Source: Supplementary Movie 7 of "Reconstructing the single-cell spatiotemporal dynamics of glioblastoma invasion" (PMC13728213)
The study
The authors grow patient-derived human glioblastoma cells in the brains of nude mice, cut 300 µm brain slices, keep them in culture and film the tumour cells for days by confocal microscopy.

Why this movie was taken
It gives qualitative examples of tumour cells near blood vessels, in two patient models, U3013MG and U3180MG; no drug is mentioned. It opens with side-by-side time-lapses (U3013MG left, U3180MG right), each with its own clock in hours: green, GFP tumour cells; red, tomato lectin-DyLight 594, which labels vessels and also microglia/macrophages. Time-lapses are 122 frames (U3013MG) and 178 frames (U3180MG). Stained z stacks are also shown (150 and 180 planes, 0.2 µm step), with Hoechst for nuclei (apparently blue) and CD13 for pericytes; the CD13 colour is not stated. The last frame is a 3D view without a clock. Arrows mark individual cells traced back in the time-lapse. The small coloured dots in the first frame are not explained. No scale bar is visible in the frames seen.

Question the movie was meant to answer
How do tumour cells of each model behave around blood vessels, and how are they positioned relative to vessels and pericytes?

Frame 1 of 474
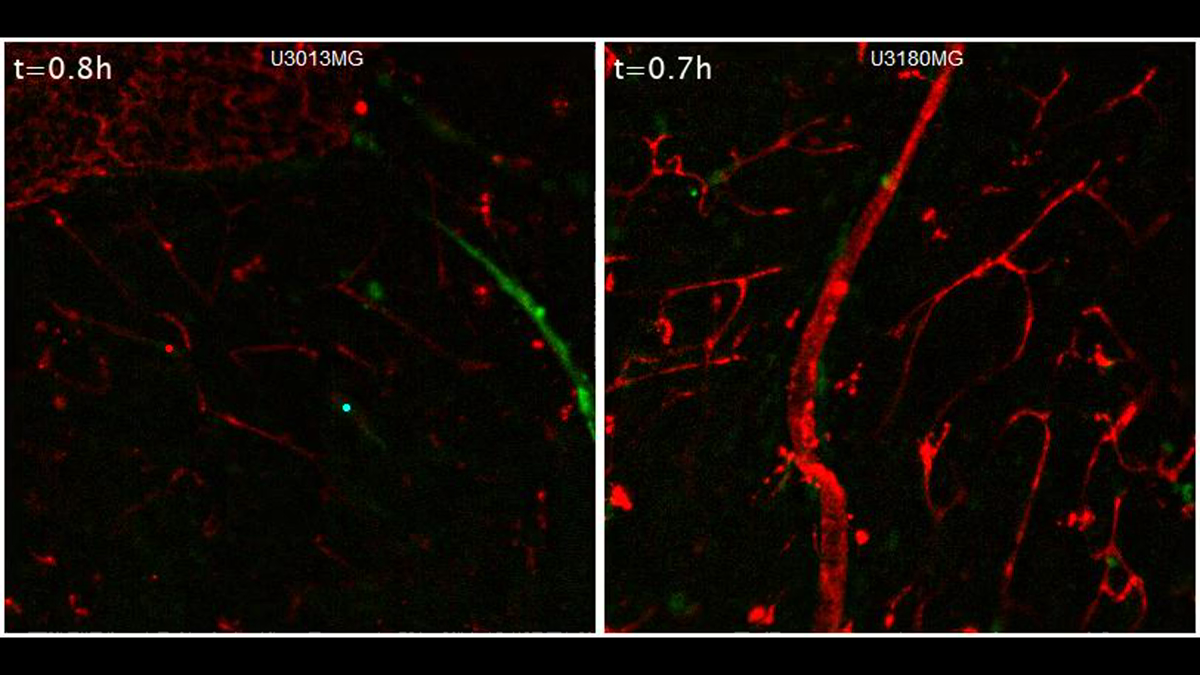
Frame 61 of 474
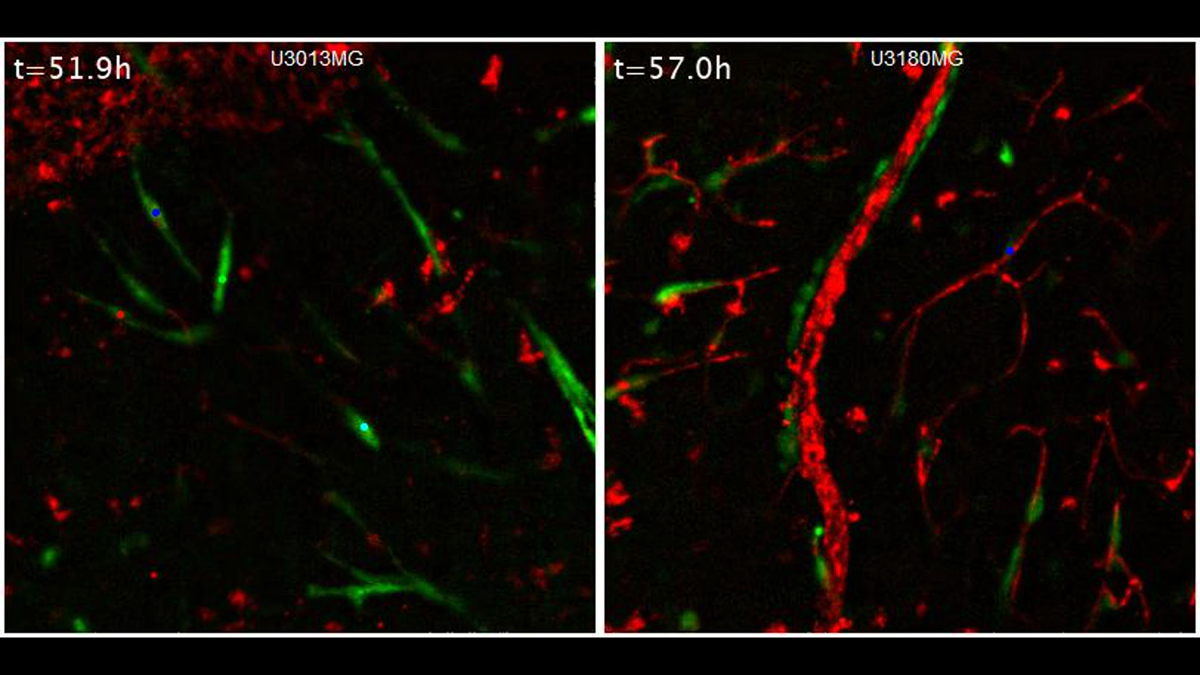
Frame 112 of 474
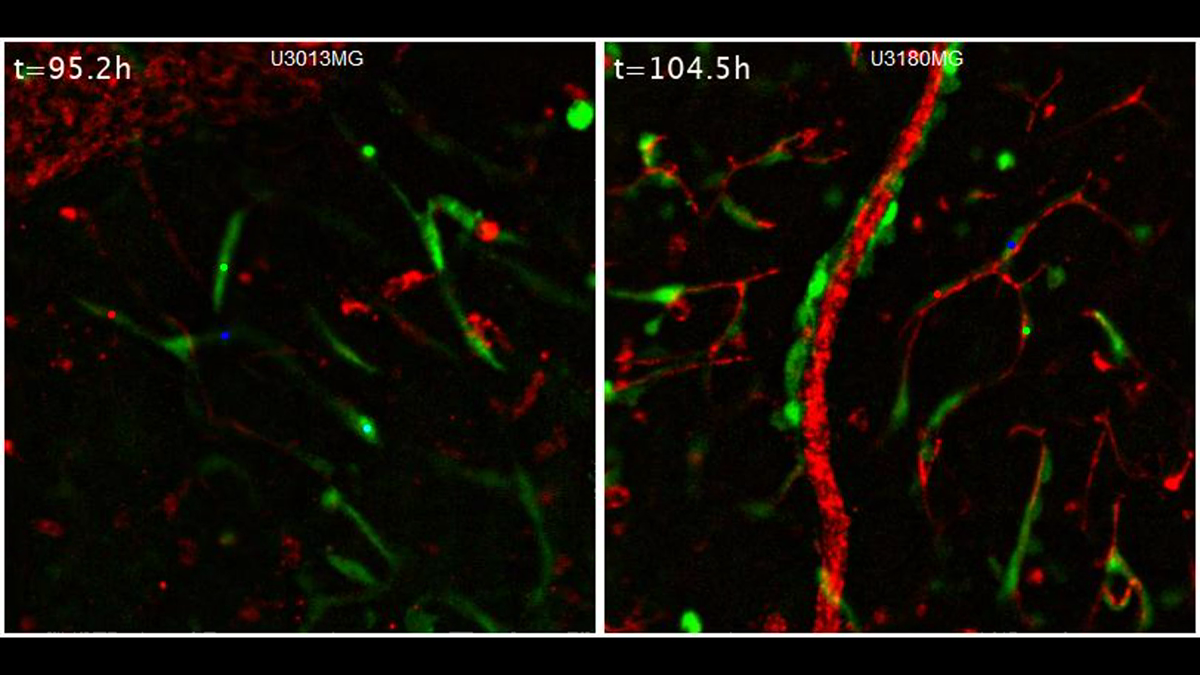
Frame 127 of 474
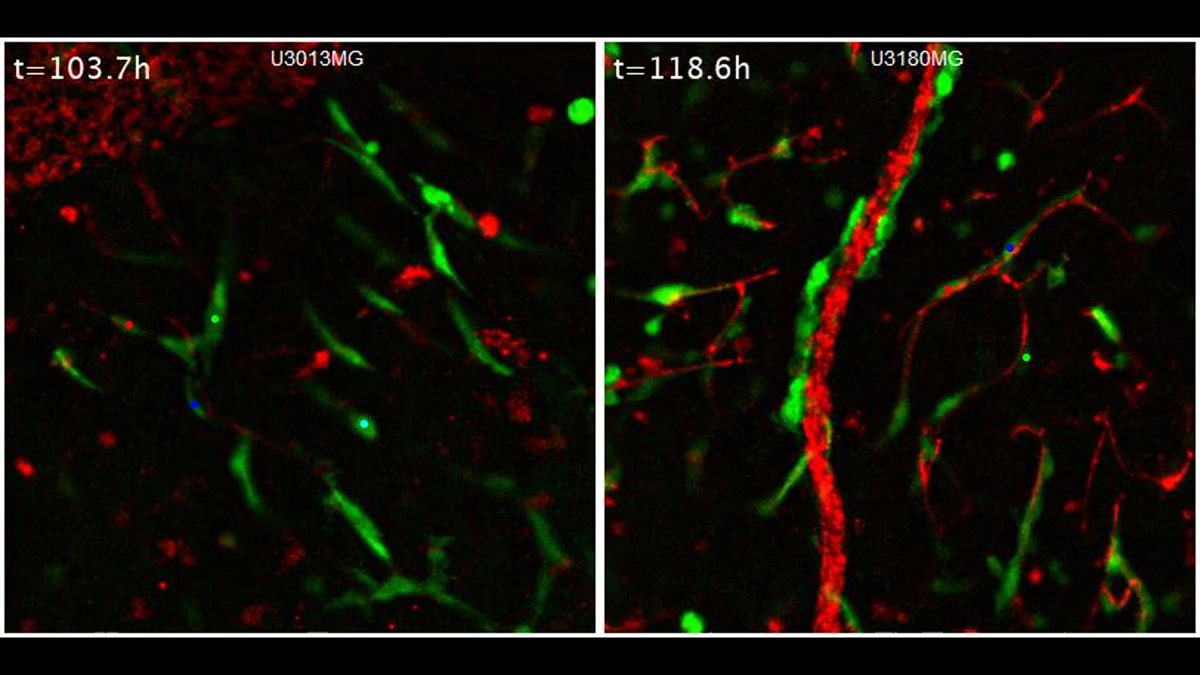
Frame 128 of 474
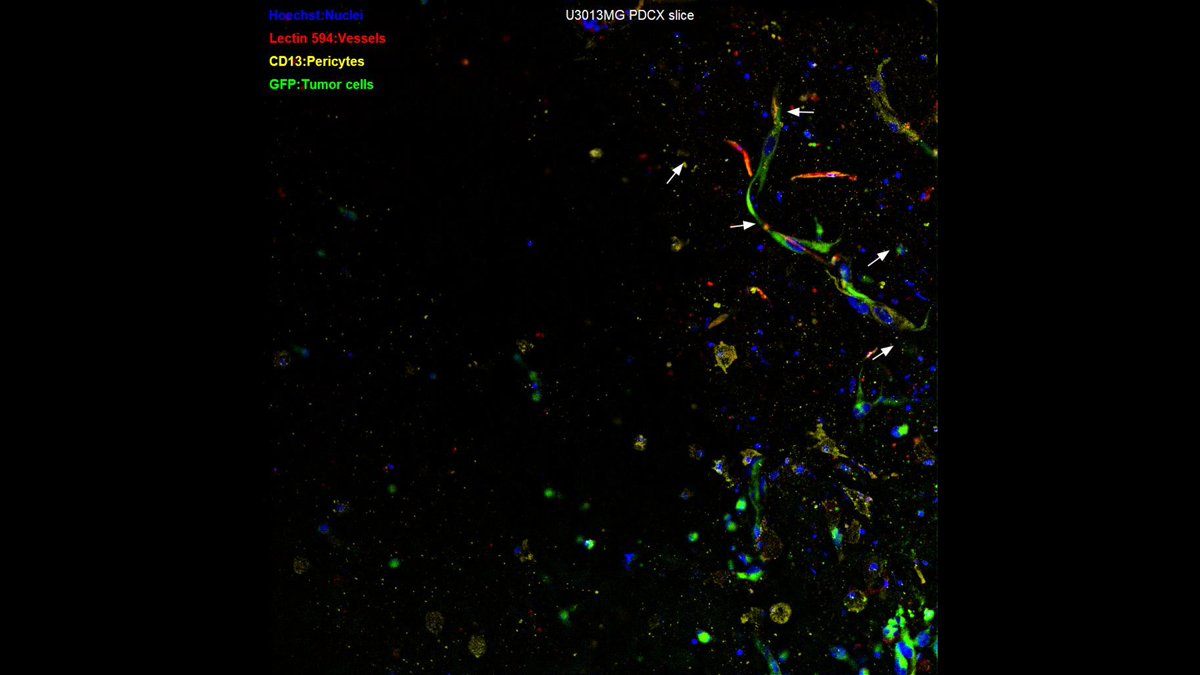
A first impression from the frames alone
Lectin beading appears to spread along the large vessel rather than arise everywhere at once. Seen: at 0.7 h lectin lines a mostly smooth, faintly cross-banded wall. By 26 h the bend and the stretch above it are coarsely beaded while the lower stretch is still fairly smooth. The lower stretch becomes granular over the next tens of hours, and by about 76-89 h the whole length is beaded. Nearby capillaries stay thin and continuous. Inference: this could be a travelling change in the wall (endothelial retraction, lectin internalisation, mural cell rounding) that starts at a weak point such as the bend and affects a large vessel but not capillaries. It largely precedes the bright tumour sleeve, so a changing wall might favour tumour attachment, or the two may be unrelated. The notes record beading but not its order along the vessel.

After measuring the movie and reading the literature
Slice vessel turns grainy stretch by stretch
In one large vessel of a cultured brain slice, the smooth lectin coat turns grainy at different times in different stretches (about 8 to 43 hours), but a wave moving outward from the bend is not shown and a slow change of focus along the vessel is not excluded.

The tests that would settle the cause could not be run: no tumour-free large vessel, endothelial reporter or per-time z stack is available. What follows is one vessel.

A large vessel in the U3180MG slice starts with a fairly even lectin coat and ends granular. The first reader thought the grain spread along it. In the straightened vessel, different stretches do change at different times, in all 27 versions of the measurement. The bend reaches half its rise near frame 9 (about 8 h), two stretches above it near 18, the lower stretch near 40 and the top near 46.

It is not a demonstrated wave. A stretch just below the bend was granular from the first frame; one far above the bend changed before the nearer lower one; and distance from the bend does not predict onset (rho 0.52, p 0.15, n=9). Nor does grain accumulate: whole-vessel texture is flat, then falls, as coarse beads give way to finer, less stable grain.

Depth is the main worry. Planes were 10 µm apart through a 10X lens, the vessel is tilted in the end stack, and over time the top widens while the middle narrows. Against this, bright depth slabs of the fixed vessel differ in granularity only about 1.2-1.4-fold, less than the rises seen, and sharpness elsewhere is roughly stable. Tilt is neither shown nor excluded. A jump at frame 49 adds to the late changes but does not start them.

The stack shows a corrugated CD13 sleeve around a lectin-positive interior crowded with nuclei. Macrophage-like objects also sit at the bend and one crawls on the wall (identity inferred). Of two other large vessels, Movie 1B's became granular while dimming, with a rough end-to-end order confounded by brightness; Movie 3F's rose in 1 of 5 bins. Capillaries showed no rise, a weak negative.

Beading precedes most of the tumour sleeve, but the orders differ: at frame 83 the bend, an early beader, has the least green. That gives no support for local recruitment.

The paper does not describe this. Supplementary Fig. 16D shows the granular end state without comment, damage is measured as vessel length, and U3180MG vessels are called undisrupted. Vessel loss in slice culture is known; PMC3042620 imaged whole vessels in z because swelling moves them. Only the staggered timing is left as new.

I judge it an uneven deterioration or relabelling of a flow-free vessel, its order possibly shaped by focus.

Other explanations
1. Slow tilt or flattening through the optical plane (about 25% as main cause of the ORDER). For: 10 µm z steps, 10X lens; the vessel is tilted in the end stack; width rises at the top and falls in the middle; granularity in the fixed vessel varies with depth. Against: the largest depth differences come from dim slabs. In slabs near full brightness the range is only 0.23-0.30 upper, 0.24-0.33 lower, 0.27-0.32 top, about 1.2-1.4x, below the measured 1.75-2.1x rises. Off-vessel sharpness is roughly stable. The stack is a different, stained preparation, so this is not decisive.
2. Lectin-labelled perivascular macrophages or microglia crawling on the wall (about 10% as main cause, likely a contributor at the bend). For: lectin labels them; bead-like objects sit outside the wall at the bend, which changes most in the first 10 frames; a bright object moves y370 to y430 over frames 55-90. Against: most beads stay in place for many frames. Identity untested.
3. Travelling wall injury from the bend (about 10%). For: the bend is early; rho 0.52; Movie 1B has some order. Against: p 0.15; distance fails in the lower stretch; one stretch granular from the start.
4. Registration, medium change or display alone: adds a jump at frame 49 but does not make the earlier onsets.
Tumour link: untested. Beading comes before most of the green rise, but the orders do not match: at frame 83 mean green is 10.9 at the bend, 14.4 lower, 34.6 upper; by frame 125 the bend reaches about 30 while the lower stretch stays near 13. The top region's green was uneven from the start.

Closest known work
Nearest, PMC3042620 (opened by passages): hippocampal slice cultures keep vessels without flow; vessel number falls with time and fragmentary vessels remain at three weeks; smooth muscle cells cover larger vessels; tissue swelling and apparent vessel movement made the authors image whole vessels in z. Same: vessel decline ex vivo and the focus problem. Left as new: only the staggered timing of lectin grain along one vessel.
PMC4557061 (opened by passages): vessels in cultured slices stay tube-like for laminin/collagen IV at two weeks, and a marker change need not mean a vessel change. Different: fixed, basement-membrane markers.
PMC11808140 (search opening only, a check, not opened): live imaging of laminin-positive slice vessels.
PMC13728213 (source paper, opened): described above.

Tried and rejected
Isotropic granularity per bin mixed cross-vessel shape with beading and gave no clear order; blob counts were noisy. The frame-49 jump as sole cause of late onsets was rejected because both ends rose earlier. Global focus loss: not seen. Capillary measure found no rise, but its first value (0.486) reflects early tissue shift and it was not validated on a beading capillary, so it counts weakly; some capillaries in Movies 1B and 1C look beaded by eye. Movie 6 large vessels are too small to measure. Depth dependence across all slabs was inflated by dim slabs and is now limited to bright ones. Searches on lectin uptake, beaded regression and co-option found no direct match.

